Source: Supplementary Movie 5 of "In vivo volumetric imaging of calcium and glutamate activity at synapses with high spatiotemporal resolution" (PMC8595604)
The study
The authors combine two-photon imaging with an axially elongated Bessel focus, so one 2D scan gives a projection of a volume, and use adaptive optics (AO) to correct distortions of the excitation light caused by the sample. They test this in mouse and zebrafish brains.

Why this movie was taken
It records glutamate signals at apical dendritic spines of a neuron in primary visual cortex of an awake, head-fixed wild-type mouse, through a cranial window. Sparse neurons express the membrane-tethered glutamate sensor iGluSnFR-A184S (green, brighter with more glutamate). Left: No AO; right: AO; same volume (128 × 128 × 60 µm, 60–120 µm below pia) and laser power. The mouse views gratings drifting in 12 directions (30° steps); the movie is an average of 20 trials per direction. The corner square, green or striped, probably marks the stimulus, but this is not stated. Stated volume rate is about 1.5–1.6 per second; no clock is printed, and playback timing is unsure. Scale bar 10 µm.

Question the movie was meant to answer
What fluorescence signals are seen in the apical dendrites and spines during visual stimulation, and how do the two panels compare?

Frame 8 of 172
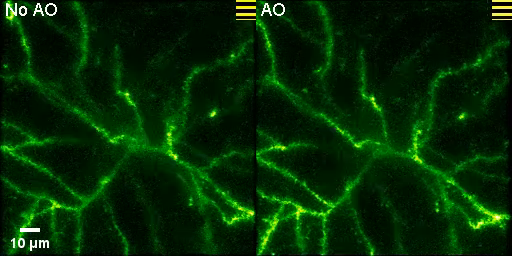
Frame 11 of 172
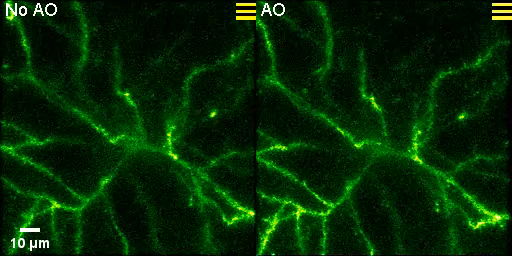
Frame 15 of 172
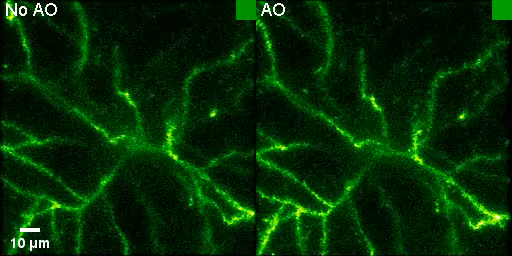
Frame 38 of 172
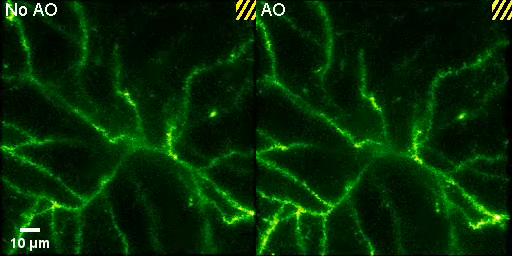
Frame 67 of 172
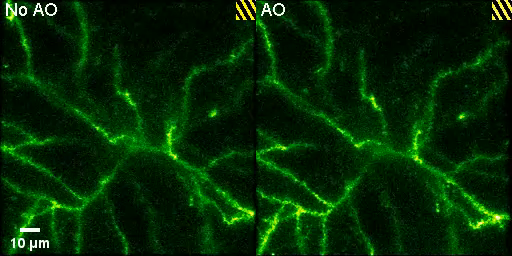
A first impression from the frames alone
The dendrites receive a brief arbor-wide glutamate rise at every grating onset, for all 12 directions, which fades while the grating still drifts. Seen and measured in the notes: branch fluorescence rises about 5% on average over the first two volumes in both panels and is gone by about the fourth volume, with stripes still on. It recurs at all 12 onsets with no direction preference shared by the panels. Established: iGluSnFR reports extracellular glutamate, and layer 2/3 calcium activity in awake naive mice was reported not to adapt to sustained gratings (PMC5298877). Inference: apical input may signal visual change, through feedback, thalamic or arousal-related axons, or release may depress quickly. Pooled, spilled-over glutamate from many differently tuned axons would hide tuning. Because the sensor's slow unbinding should prolong signals, a fast decay is notable. Stimulus-locked arousal or residual depth movement remains possible.

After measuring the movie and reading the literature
Neuron-wide glutamate-sensor blip when gratings switch on
In one mouse visual cortex neuron, a glutamate sensor over almost the whole visible dendritic tree brightened for about a second each time a moving grating appeared, in all 12 directions, and faded while the grating was still moving.

The tests that would settle the cause cannot be run here: there is no glutamate-insensitive label, no single trial and no pupil or running record. What follows is firm on the signal and inferential on its origin, for one neuron.

Seen. The arbor-mean sensor signal rises at 12 of 12 grating onsets in each panel, by 4.8 % without and 5.3 % with adaptive optics. No other phase or cycle length gives anything close. Averaged over directions, about 99 % of small branch blocks rise; for single directions 87-88 % do. The rise is gone by the fourth volume while the stripes remain. The first reader's observation stands.

The laser scan gives a strong check. Lower rows are scanned later: in the first striped volume they have risen more than the top, and in the next they are already falling. Unfolded by row the data form one pulse, smoother than every shuffled order in 4 of 4 glutamate panels, with a 7-9 % apical peak and about 1.1 s width. Compression or normalisation would not do this. It also puts a top-to-bottom bias into any map of the response.

Two smaller features were missed. A step at grating offset appears in 10-11 of 11 offsets per panel. A late dip below rest appears in 11, 11 and 12 of 12 directions in three panels but only 8 of 12 in the basal AO panel, so I do not rely on it.

Inferred. The change scales with brightness and comes without residual shift. The basal arbor responds as much or more (Movie 6), which speaks against a private apical feedback signal. Two of two calcium grating movies show an onset burst and fade. I favour a generic network burst at contrast onset, pooled by a sensor that reaches many synapses, at about 70 %.

Against. A bright isolated spot barely responds. In Bessel Movie 1 dark areas rise as much as bright ones. Arbor means per direction agree weakly between panels (r=0.20), and a weak direction-specific pattern repeats in the basal movie (r=0.071), so 'untuned' is not absolute. Arousal, pH and other glutamate-independent changes remain open.

Known. Fig. 5f contains onset peaks, clearest in spine b4, without comment; the paper averages over the grating. Onset transients in stationary mouse V1 are established, and the reported lack of adaptation excludes the first second. What remains new is seeing it on one neuron's apical and basal glutamate signal: a modest, familiar kind of result.

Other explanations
1) Stimulus-locked arousal or movement drives or adds to the burst, ~12 %. For: whole arbor, all onsets. Against: rise begins within the first striped volume; no residual lateral shift and sharpness change at most 0.9 %. Registration hides lateral motion and a 60-µm focus tolerates depth motion, so not excluded.
2) Non-glutamate optics or sensor change (light leak, laser gain, blood volume, pH), ~12 %. Light leak: against, change scales with brightness and fades during the grating. Gain: against, basal AO rises 8.1 % and basal No AO 4.9 %, and Gaussian Movie 2 bright structures rise ~25 % against ~4 % in dark areas; for, roughly constant 5 % across apical brightness and similar rise in puncta. Blood volume: unlikely for the early rise, fair for the late ~1 % dip. pH: untested.
3) Apical-specific change signal from feedback or higher-order thalamus, ~5 %. Against: basal dendrites respond as much (No AO 4.9 vs 4.8 %) or more (AO 8.1 vs 5.3 %).
4) Compression, splicing or baseline choice for the onset rise, <1 %. Baseline choice remains a real concern for the dip, since only four blank volumes precede each onset and follow the OFF step.

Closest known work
Nearest: PMC11289260 (opened). Mouse V1 spikes: in stationary animals a large onset transient falls to a lower steady rate, less in locomotion. Same: onset burst and fade. Differs: spikes, 1-s moving dots. Left as new: the same kind of transient seen by a glutamate sensor over apical and basal arbors of one neuron, for all 12 directions.
PMC5298877 (opened): no adaptation in awake naive mice to 10-s gratings; slope fit starts at 1 s, tuned cells only. Compatible with a ~1-s transient.
PMC10250197 (opened): A184S and iGluSnFR3 grating responses on V1 dendrites under light anaesthesia, A184S less confined to spines; its supplementary widefield visual recordings were not seen and could hold the same transient.
PMC7000673 (opened): A184S on awake macaque V1 dendrites, tuned inputs, apical and basal time courses compared; no untuned common component in the passages read.
PMC12358812 (opened): widefield GABA sensor with cpSFGFP control showing no evoked change, the kind of control missing here.
PMC6879601, PMC3789212: seen in search lists only, not opened.

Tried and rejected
Light leak as additive offset: rejected. Duplicated frames: removed. Phase and period nulls: clean. Residual lateral motion or blur: none large enough. Fine spatial map as synaptic structure: odd/even r 0.26-0.77 and AO/No AO r 0.36-0.45, but part of it is the top-to-bottom scan skew, so not claimed. Arbor-wide orientation bias: one of eight tests p=0.04 (No AO apical peak), AO p=0.49, rejected. Isolated puncta as insensitive control: inconclusive, the single bright spot barely responds while puncta as a group rise. Soma: green channel saturated; rise visible in the red display channel but not calibrated. Half-volume delay between apical and basal planes: not seen, not interpreted.

